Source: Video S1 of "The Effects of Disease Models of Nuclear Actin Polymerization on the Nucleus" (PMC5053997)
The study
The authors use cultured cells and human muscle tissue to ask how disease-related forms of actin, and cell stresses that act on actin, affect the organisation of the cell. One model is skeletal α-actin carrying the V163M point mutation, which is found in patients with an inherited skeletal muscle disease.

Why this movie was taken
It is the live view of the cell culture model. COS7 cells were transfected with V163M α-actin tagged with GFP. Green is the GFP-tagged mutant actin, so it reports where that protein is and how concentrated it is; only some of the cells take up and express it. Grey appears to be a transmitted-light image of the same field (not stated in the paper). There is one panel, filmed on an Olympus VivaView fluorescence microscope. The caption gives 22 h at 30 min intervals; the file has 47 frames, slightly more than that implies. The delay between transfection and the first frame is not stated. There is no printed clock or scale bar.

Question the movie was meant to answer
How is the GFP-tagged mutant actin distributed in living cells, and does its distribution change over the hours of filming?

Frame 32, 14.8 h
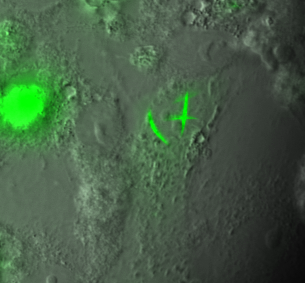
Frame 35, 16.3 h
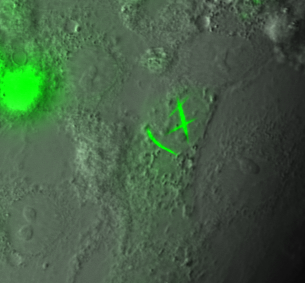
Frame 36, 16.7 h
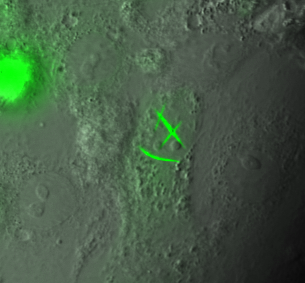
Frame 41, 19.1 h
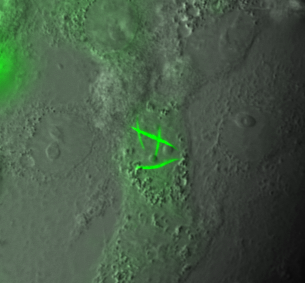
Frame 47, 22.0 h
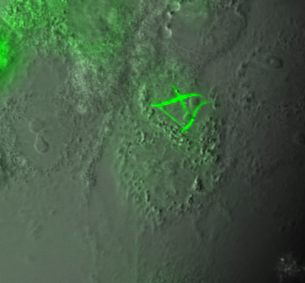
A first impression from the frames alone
The spindle may keep lengthening after the main rods have nearly stopped. Frames: at 19.1 h the spindle is a short piece near the cross-bearing rod's tip. From 20.1 h a thin straight line spans from that tip to the curved rod, and it persists at 22 h, while the main rods change length little. Inference: if this is growth, actin is still available, so the main-rod stall would be a local limit such as blocked tips rather than an empty pool. The spindle still has open nucleoplasm ahead of it. Tilt bringing an already long spindle into the focal plane is the main alternative.

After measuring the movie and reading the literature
Thin nuclear actin rod partly slid into view
In the one nucleus filmed, a thin rod of mutant actin seems to shoot out late in the movie, but it was already about 31 of its final 37 pixels long, about half of the apparent extension is the rod shifting or tilting past a thicker rod, and the film cannot say whether the rest is growth.

Late growth of the thin rod cannot be settled from this film. It would need z-stacks at unclipped exposure, a measure of free nuclear actin, and more than the one rod in one nucleus seen here.

The mutant actin forms a straight thick rod with a short cross-arm, a curved rod along the lower edge, and a thin rod near one tip of the straight rod. The first reader saw the thin rod as a short piece at 19.1 h that later spans the gap to the curved rod.

The rod is real but was not short at 19.1 h. It crossed the straight rod with 18.5 px below and 12.8 px above: 31.2 px. By frame 47 it measured 37.5 px. Meanwhile the lower arm gained 3.77±0.77 px/h, the upper arm lost 1.74±0.64 px/h, and the rod turned from about 78 to 39 degrees. About half of the apparent extension is therefore shift or tilt; much of it is one step, and without frame 41 the share is about a quarter.

Total projected length does keep rising, +2.03±0.39 px/h, in 7 of 7 leave-one-out fits, no faster than in frames 36-41. This counts against pure sliding.

Integrated fluorescence is the test of added actin. It rises in frames 36-41 in 9 of 9 settings, so the rod was adding actin then. In 41-47 it has no significant trend in 9 of 9 settings. Without the dim last frame it leans up in 6 of 9, none significant. The first reader's refuting outcome is met on all frames, but the fit without frame 47 allows growth.

Both thick rods level off in projection after frame 41, at about the time the thin rod's brightness does. That fits one shared limit as well as blocked tips (inference). Nucleoplasm signal is steady but includes out-of-focus cytoplasm. Thick-rod cores are clipped, so no actin budget can be drawn. Display scaling and splices are not supported as causes.

The paper says of this movie that the rods grow with time and are restricted by the nuclear periphery. I viewed all five figures; none plots growth. Rods elsewhere grow at ends and sides and need monomer. Only a possible difference in timing between rods is left as new, and it is not established.

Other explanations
1. True continued growth at a free tip while the main rods are locally blocked (about 20%). For: total length +2.0 px/h in 41-47, 7 of 7 leave-one-out fits; both main rods plateau. Against: integrated signal does not rise significantly in any of 9 settings; the thick rods flatten in length and the thin rod in brightness at about the same time, which a shared limit explains equally well. Local blocking itself is untested.

2. Pure tilt or focus change with no growth after frame 41 (about 15%). For: upper arm shortens, intensity per px falls (-19±8 per h, p=0.06), integrated signal flat. Against: the length slope is the same as before frame 41, when integrated signal was rising.

3. Transfer of actin from thick to thin rods (about 5%). For: the curved rod's integrated signal falls (-2304±399/h in 41-47). Against: that rod bends and moves in focus, and the thin rod gains nothing significant.

4. Display scaling or splices: not supported. Dark background and median green are unchanged in 30-47, and frame-to-frame differences are even.

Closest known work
Nearest: PMC5053997 (source, opened in passages): same movie, says rods grow and are limited by the nuclear edge. What is left over is only a possible difference in timing between one thin rod and two thick rods, which is not established here.

PMC5225641 (opened in passages): Dictyostelium nuclear actin-cofilin rods; purified rods grow at ends and sides, and a monomer supply is needed. Differs: cofilin rods under DMSO, minutes, no comparison of rods in one nucleus.

PMC4110419 (opened in passages): nuclear EYFP-actin bundles 1-15 µm, straight to curved, some at the lamina. Differs: NLS-tagged beta-actin, no growth rates in passages read.

PMC12006845 (opened in passages): fly nurse cell GFP-actin rods, longer and fewer when nuclear actin is thought to be higher; fixed tissue.

PMC1779783 (opened in passages): V163L actin nuclear aggregates in myoblasts; no growth kinetics in passages read.

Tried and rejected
Path tracing in a check was unreliable for frames 28-33, where the blurred rod overlaps the main rod; those frames are not used. A check merged the thin rod with the curved rod at frame 47; replaced by a check. The cross-arm was tried as a control: +1.16±0.33 px/h in 36-41, but its tip reading jumps between 28 and 40 px in 41-47, so it cannot serve there. Transfer from thick to thin rods was considered and not supported. Clipping rules out an actin budget for the main rods. Apertures of 3, 4 and 6 px with thresholds 60, 75 and 90, and leave-one-frame-out fits, were run as the missing test: they leave late growth undecided.

